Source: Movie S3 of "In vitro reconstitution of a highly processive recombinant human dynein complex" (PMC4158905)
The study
The authors produce the complete human cytoplasmic dynein complex in insect cells and use purified proteins, without cells, to ask what determines how individual dynein complexes behave on microtubules. They test dynactin (purified from pig brain) and BICD2N, the N-terminal 400 amino acids of the mouse cargo adaptor BICD2 fused to GFP.

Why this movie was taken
It is the example of dynein mixed with both dynactin and BICD2N (1 dynein : 2 dynactin : 20 BICD2N dimers) in 2.5 mM ATP. Dynein heavy chains carry the dye TMR, so bright spots on the dark, greyscale background are labelled dynein. GFP-BICD2N, dynactin and the microtubule are not shown. The narrow strip follows one stabilised microtubule fixed to the glass and running horizontally: minus end at the left, plus end to the right, outside the field. TIRF microscopy at about 25 °C; image width 19 µm (about 0.105 µm per pixel). The movie covers 113 s in 367 frames, about 0.31 s per frame if evenly spaced; no clock is printed.

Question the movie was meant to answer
How do individual dynein complexes behave on a microtubule when dynactin and BICD2N are both present?

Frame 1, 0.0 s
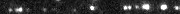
Cytoplasmic dynein is a roughly 1.4 MDa machine whose two heavy chains each carry an AAA+ ATPase ring, with a microtubule-binding domain at the end of a stalk. ATP hydrolysis drives cycles of release, linker swing and rebinding that move it toward the minus end, here at the left. From other work, purified mammalian dynein alone mostly binds, diffuses or makes only short movements, partly because its two motor domains can hold each other in an inhibited arrangement. Dynactin and the coiled-coil of a cargo adaptor such as BICD2N bind along dynein's tail, and dynein and dynactin associate only weakly without the adaptor. The experiment asks whether the three together change what a single dynein does when ATP is plentiful.

At this moment about ten TMR-dynein spots already sit along the microtubule, more of them on the plus-end side of this segment, including one pair under half a micrometre apart. Their brightness differs greatly. The faint ones could be single dyneins, while the brightest, including the broad one in the close-up, probably hold several dyneins, clustered or unresolved. One frame cannot tell moving from stuck dynein, and because BICD2N and dynactin are unseen, it cannot show which dyneins are in complexes.

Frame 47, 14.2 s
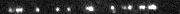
Dyneins on this one microtubule already behave in three ways: some walk to the minus end, some wander back and forth, and some stay put. The clearest walker leaves a stationary dynein about 0.4 µm away and covers about 3.6 µm in 14 s at a steady 0.26 µm/s; another spot lands just ahead of it near 8.6 s and the two overlap. A faster dynein passes that same stationary one at about 7.5 s and covers over 5 µm at about 0.7 µm/s. Such directional stepping is expected when dynactin and BICD2N hold dynein in a motile arrangement, probably the case here, although neither is visible.

Nearer the minus end, a bright spot appears by about 1 s and drifts both ways over roughly 1 µm for more than 10 s, as expected for a motor that keeps contact with the track without productive stepping. The group nearest the minus end does not move. On the plus-end side, the broad bright spot seen at the start shifts only about 0.3 µm, while the bright one behind it creeps about 1 µm. These may be clusters held back by inactive motors. New dyneins enter from the plus-end side, and where neighbours crowd, brightening may be overlap and not assembly.

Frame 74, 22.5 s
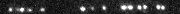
Dyneins on this track now show very different speeds, and some move without any fixed direction, so only some are fully active. One faint spot, probably one or a few dyneins, emerges from the bright central cluster at about 14.8 s and runs more than 4 µm in 5 s, near 0.8 µm/s. That makes 0.26 µm/s a poor guide to free-running speed. A new dynein lands in the middle stretch at about 18 s and stays exactly there. Another, walking at about 0.65 µm/s, reaches it near 20 s and continues for about 1.5 µm beyond, so it probably passes, perhaps on a neighbouring protofilament, though swapped identities are possible.

The central cluster still creeps, at about 0.1 µm/s, perhaps because stuck or inhibited motors act as a brake. Farther plus-endward, a bright group resolves into separate spots that go both ways: some advance minus-endward, while one slides about 1.4 µm plus-endward between about 19 and 20.5 s. Nearer the minus end, a dynein that had rested for several seconds also slides plus-endward after 21 s. Such backward excursions suggest diffusion by motors that are bound but not stepping productively. Two mid-track spots vanish by 17 s; at least one probably detached or bleached.

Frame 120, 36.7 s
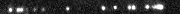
Dyneins keep walking toward the minus end, each at its own speed, and the bright central cluster does not hold together as one unit. By 25 s it resolves into two spots about 0.7 µm apart. The front one speeds up and runs on at about 0.5 µm/s, growing fainter, while the rear one stays until about 28 s and then advances steadily at 0.18 µm/s. Several dyneins had therefore been crowded there, though a new arrival could contribute.

The dynein that landed mid-track stays fixed throughout. A neighbour of it shifts between its two sides from about 29 to 34 s and moves both ways, more like diffusion than a walk past it. Farther plus-endward, a bright walker reaches another fixed dynein at about 28 s and leaves it behind, continuing at about 0.19 µm/s overall. Several dyneins near the minus end also remain fixed, so bound but non-walking motors persist in saturating ATP.

Other dyneins drift backward. On the plus-end side, one spot moves about 0.5 µm plus-endward between 28 and 31 s and overlaps a wandering neighbour to form a bright group. Only later does a walker, entering from the plus end at about 0.5 µm/s, reach that group. Overlap of diffusing and walking motors, not stable assembly, can thus explain the brightening.

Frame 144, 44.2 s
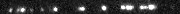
Dyneins continue to walk steadily toward the minus end, and one apparently joins the track partway along it. A bright spot absent at 39 s appears in the middle stretch at 40 s and at once advances at about 0.25 µm/s. It probably landed from solution already able to walk. Its brightness suggests several dyneins, although a fast runner from behind is not fully excluded.

Two other dyneins move at an even 0.16-0.17 µm/s. One of them closes about 1.1 µm on the fixed mid-track dynein and merges with it by 44 s. Whether it will stall or pass cannot be told yet. The fixed dynein does not shift, so it is probably held to the microtubule and not diffusing.

The plus-end bunch disperses: part of it leaves at roughly 0.6 µm/s and reaches the pair ahead by 42 s. A separate spot then emerges in front of that pair, with identity uncertain. This favours transient crowding over stable assembly. What remains behind also spreads backward: a bright spot lies about 0.6 µm farther plus-endward by 42 s than at 41 s and drifts forward again by 44 s, more like diffusion than directed arrival. Several dyneins near the minus-end side stay put.

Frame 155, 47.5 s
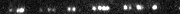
A walking dynein now catches up with a stationary one, while a group behind it splits in opposite directions. The walker that stood ahead of the plus-end pair covers about 1.7 µm at roughly 0.5 µm/s and by 47.5 s lies against the fixed mid-track dynein. The earlier walker that had merged there by 44 s now shows on the minus-end side of the fixed dynein, which has not moved. The slow 'creep' of this bright spot was therefore a walker crossing a fixed neighbour, and motors can probably get past one another, although exchanged roles cannot be excluded. A further spot appears 0.6 µm ahead at 47.5 s, too suddenly to be assigned.

Toward the plus end, one bright spot separates from 46.6 s. One part moves minus-endward about 0.5 µm, while another appears at successive positions up to 1.2 µm farther plus-endward by 47.5 s, with its steps shortening. A diffusive slide explains this more simply than two landings in a row.

In the middle stretch, a spot appears beside the bright walker at 46.3 s and is gone within about 1 s, consistent with a brief landing. The walker itself continues minus-endward, and the group nearest the minus end stays put.

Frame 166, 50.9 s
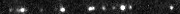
Walking dyneins now move clear of the fixed mid-track dynein, while other motors leave the track abruptly. By 50.9 s two spots, about 0.3 µm apart, lie more than 1 µm minus-endward of the fixed dynein, which remains, dimmer, exactly where it was. One of them had come from behind at about 0.5 µm/s. This supports passing, perhaps on another protofilament, and the dimming fits motors that had only overlapped the fixed one.

Release is also prominent. The spot that slid plus-endward until 47.5 s holds its place for about 1.5 s, then is gone by 49.4 s. The part that had moved minus-endward stops at 48.2 s, stays fixed until 50.6 s and is absent at 50.9 s. The spot that appeared ahead of the crowded central group at 47.5 s is also gone by 48.2 s, by detaching or by slipping back into the group. The first two abrupt losses of bright spots suit detachment better than gradual bleaching of several dyes.

In the middle stretch, the two members of a bright walking pair overlap as they advance at about 0.3 µm/s. Nearer the minus end, a faint dynein walks about 0.9 µm at 0.25 µm/s and overlaps another faint one. The minus-end group does not advance.

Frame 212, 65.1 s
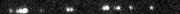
Walking dyneins are now delivering motors toward the minus end. The close pair at 50.9 s separates because its members move at different speeds: the front one covers about 6 µm in 12 s at a steady 0.5 µm/s, one of the longest runs so far, while the rear one averages about 0.16 µm/s. The bright dynein ahead of them travels at about 0.3 µm/s. Both leading walkers reach the group nearest the minus end, whose signal roughly doubles by 62.7-65.1 s, with no spot leaving beyond it. I earlier read that group as inactive or stuck; part of it may instead be active dyneins that ran out of track or queued behind others.

Nearer the centre, a large bright cluster slows from about 0.15 to 0.07 µm/s as it closes on a fixed dynein. That dynein may obstruct it, though intrinsic pausing would look similar. At about 54 s a dynein separates from this cluster and goes the wrong way, about 0.9 µm plus-endward in 2.5 s. It moves back and forth, overlaps a second fixed dynein near 60 s and is minus-endward again by 62 s. Such two-way movement suggests a diffusing motor, so a motor in a creeping cluster need not be one that walks.

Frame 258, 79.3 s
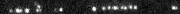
Walking dyneins now get beyond stationary ones, so a stuck motor does not fully block this microtubule. The large cluster near the centre continues minus-endward at about 0.1 µm/s and by 74.7 s has separated from the fixed dynein, which stays behind. The obstruction I suggested at 65.1 s is therefore at most partial; slowness probably lies mainly within the cluster. Farther plus-endward, a second fixed dynein holds position for all 14 s. Two walkers reach its neighbourhood by about 74 s, one after a 4 µm run at 0.6 µm/s, and spots then appear on its minus-end side, consistent with passing, although exchanged identities are possible.

Not all movement is directed. Between the two fixed dyneins, one motor wanders over about 1 µm, plus-endward as well as minus-endward, throughout. In the middle stretch, two dyneins that overlap by 67.6 s separate at 69 s: one slides nearly 1 µm plus-endward, wanders and fades by about 74 s, while the other advances at about 0.15 µm/s and stops from 73 s.

The minus-end group rearranges too. At 68-71 s one member walks about 0.9 µm farther at 0.5 µm/s and joins the spot nearest the minus end, so at least one motor queued there could still walk.

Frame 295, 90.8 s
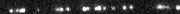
A single fast dynein now runs past both a stationary motor and a slow cluster, so motors on one track need not set each other's pace. It leaves the crowd beside the more plus-endward fixed dynein at about 82 s and covers 5.4 µm by 90.8 s at an even 0.62 µm/s. On the way it overlaps the fixed mid-track dynein near 84 s and the leading central cluster near 87.5 s, then emerges ahead of each. Overlap hides its identity for a moment, but the unbroken speed favours passing over release of a new motor from the cluster. That cluster advances only about 0.9 µm in 11.5 s. A brighter, slower group follows the runner at about 0.24 µm/s.

In the minus-end group, the rear dynein creeps about 0.5 µm and closes on the one ahead, consistent with a queue near the end of the track. The faint dyneins just behind it largely disappear by about 85 s without clearly brightening it, so they probably detached.

Toward the plus end, one dynein settles by about 83 s and then does not move, like the fixed dynein just behind it. Another appears abruptly at 81.8 s and stays nearly still, probably after landing. From its place a motor runs 2 µm at about 0.7 µm/s and vanishes by 86.5 s, so a run can also end partway. A bright group fills the plus-end edge by 83.1 s, supplied by walking, landing or both.

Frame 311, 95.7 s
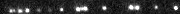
Dyneins switch from pausing to walking here, so being slow at one moment does not define a motor. The bright group behind the leading central cluster barely moves until 92.3 s, then covers about 1.3 µm at roughly 0.4 µm/s. It closes to within about 0.8 µm of that cluster, which advances at only about 0.15 µm/s. Nearer the minus end, the fast dynein that was closing on a stationary spot at 90.8 s overlaps it for about 1 s. The stationary spot dims again as a faint dynein emerges ahead of it near 93 s and runs on at about 0.65 µm/s. The runner probably passed with only a short delay, although the two could have exchanged roles.

Another dynein walks at about 0.2 µm/s into a fixed dynein and merges with it. Farther plus-endward, a stationary spot that had held its place disappears abruptly at 94.8 s, suggesting detachment. Several spots appear around it together, too suddenly to have all walked in, so landing is likely; some are gone by 95.7 s.

The minus-end queue persists, but its rear spot shifts about 0.4 µm plus-endward, through brief backward movement or changing overlap.

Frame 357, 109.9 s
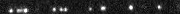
A bright group overtakes a slower one and a stationary dynein in a single run, then leaves the track before reaching the minus-end group. The group that sped up at 92.3 s reaches the creeping central cluster by 98.2 s. A bright spot then leaves the far side at about 0.5 µm/s while a slower one stays behind. The matching speed suggests overtaking, though release of a motor from the cluster is possible. The runner crosses a fixed dynein at about 101 s, continues for about 2 µm and disappears after 105.3 s, probably by detaching. A separate dynein that lands at about 100 s, some 0.7 µm beyond the fixed one, stays still, and the runner passes it too. The slow spot left behind creeps at about 0.09 µm/s toward the first fixed dynein.

The walker that merged with a fixed dynein at 95.7 s emerges beyond it by 98.2 s, moves at about 0.17 µm/s, then nearly stops after 105 s. This supports passing, probably on another protofilament, although exchanged roles remain possible. Farther plus-endward, another walker advances at 0.13-0.3 µm/s and merges with a fixed dynein by 109.9 s.

Several dyneins appear at 100.3 s and most are gone by 102.8 s, consistent with brief landings. The faint fast walker joins the minus-end queue at about 97.5 s, and the queue's rear spot later creeps about 0.3 µm forward.

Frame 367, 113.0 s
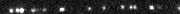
A walking dynein gets beyond a stationary one: the walker that merged with a fixed dynein by 109.9 s appears on its minus-end side from 110.5 s and advances about 0.7 µm by 113.0 s, near 0.28 µm/s, while a spot stays behind. This strengthens the case for passing, probably on another protofilament, though the two could still have exchanged roles.

Binding and release are also brisk. The rearmost dynein is gone by 110.5 s, too quickly to have walked to any neighbour, so it probably detached. A bright spot is absent at 112.1 s and present in the same place at 112.4 s, suggesting landing. It is about 0.3 µm farther minus-endward at 112.7 s and 0.8 µm at 113.0 s, which looks like one spot moving at about 1.3 µm/s. That is faster than the measured walks, so a diffusive slide is possible and two frames cannot settle it.

Near the minus end, the queue's rear spot closes in at about 0.12 µm/s while its front member stays put. Overall, many dyneins walk minus-endward here, but others stay fixed or wander both ways, and speed, pausing and residence vary between motors.

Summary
Dynein's two motor domains use ATP to step toward the microtubule minus end. From other work, isolated human dynein is diffusive or static and needs dynactin plus an adaptor such as BICD2N to move far (PMC5473941). In this movie TMR-dyneins behave in three ways. A subset walks minus-endward, mostly at 0.15-0.7 µm/s: one covers about 3.6 µm by 14.2 s, a faint spot runs near 0.8 µm/s before 22.5 s, one covers about 6 µm at 0.5 µm/s from 51 to 63 s, and another 5.4 µm at 0.62 µm/s from 82 to 90.8 s. Other dyneins stay fixed; one holds its place for the whole 113 s and another from its landing at 18 s. Others wander both ways over about 1 µm, with clear plus-endward excursions (19-23, 46-48, 54-57, 69 s).

Bright clusters creep and sometimes resolve into faster motors (25 s). Walkers often overlap a fixed dynein or slow cluster and reappear beyond it. Landing (18, 40, 82 s) and apparent detachment (49-51, 95, 105 s) exchange motors with solution. Walkers reach the minus-end group by 62.7-65.1 s and again at about 97 s, and a group persists there to 113.0 s. The sustained runs show active stepping, while fixed and wandering motors suggest that not every bound dynein is in an active complex.

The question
With dynactin and BICD2N present, a subset of dyneins moves processively toward the minus end, often for several micrometres and at individual speeds, while others on the same track are stationary or diffuse. The runs at 0-14, 51-63 and 82-91 s show the first best, the spots fixed after 18 s the second, and the wanderer at 65-79 s the third.

The movie answers the question partly. The behaviours are clear, but crowding and the brightest spots make individual complexes hard to isolate. Dynactin and BICD2N are unseen, so no moving spot can be shown to contain them. Without dynein alone or dynein plus one partner for comparison, it cannot show that both are required.

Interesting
1. Dyneins collect near the minus end, where walkers arrive by 65.1 s and one walks on to the spot nearest the end at 68-71 s; none is seen beyond that spot. Motors may remain bound after running out of track, as mRNA complexes driven by dynein, dynactin and BICD2 do (PMC6056234). I am moderately confident, although some were there at 0.0 s and the extra brightness fades by about 80 s through detachment or bleaching. Marking microtubule ends and measuring dwell times there and mid-track would test this.

2. Bright clusters are slow, and some yield faster motors (25 s) or are overtaken (87, 98 s). Inhibited or stuck partners may brake capable motors; confidence in the cause is low. In the companion two-colour movie most tracks carry one dye, while some of the slowest spots carry both, which is compatible with slowness in multi-dynein spots. Counting motors by photobleaching steps would test it, and imaging GFP-BICD2N together with labelled dynactin would test composition.

3. Walkers appear to pass stationary dyneins (7.5, 20, 48, 74.7, 84, 93, 101 and 110.5 s), perhaps by using another protofilament. Confidence is fairly high: the repeated, often constant-speed crossings argue against exchanged roles, and in the two-colour movie a walker crosses a stationary dynein of the other colour. High-precision tracking could detect sideways steps.

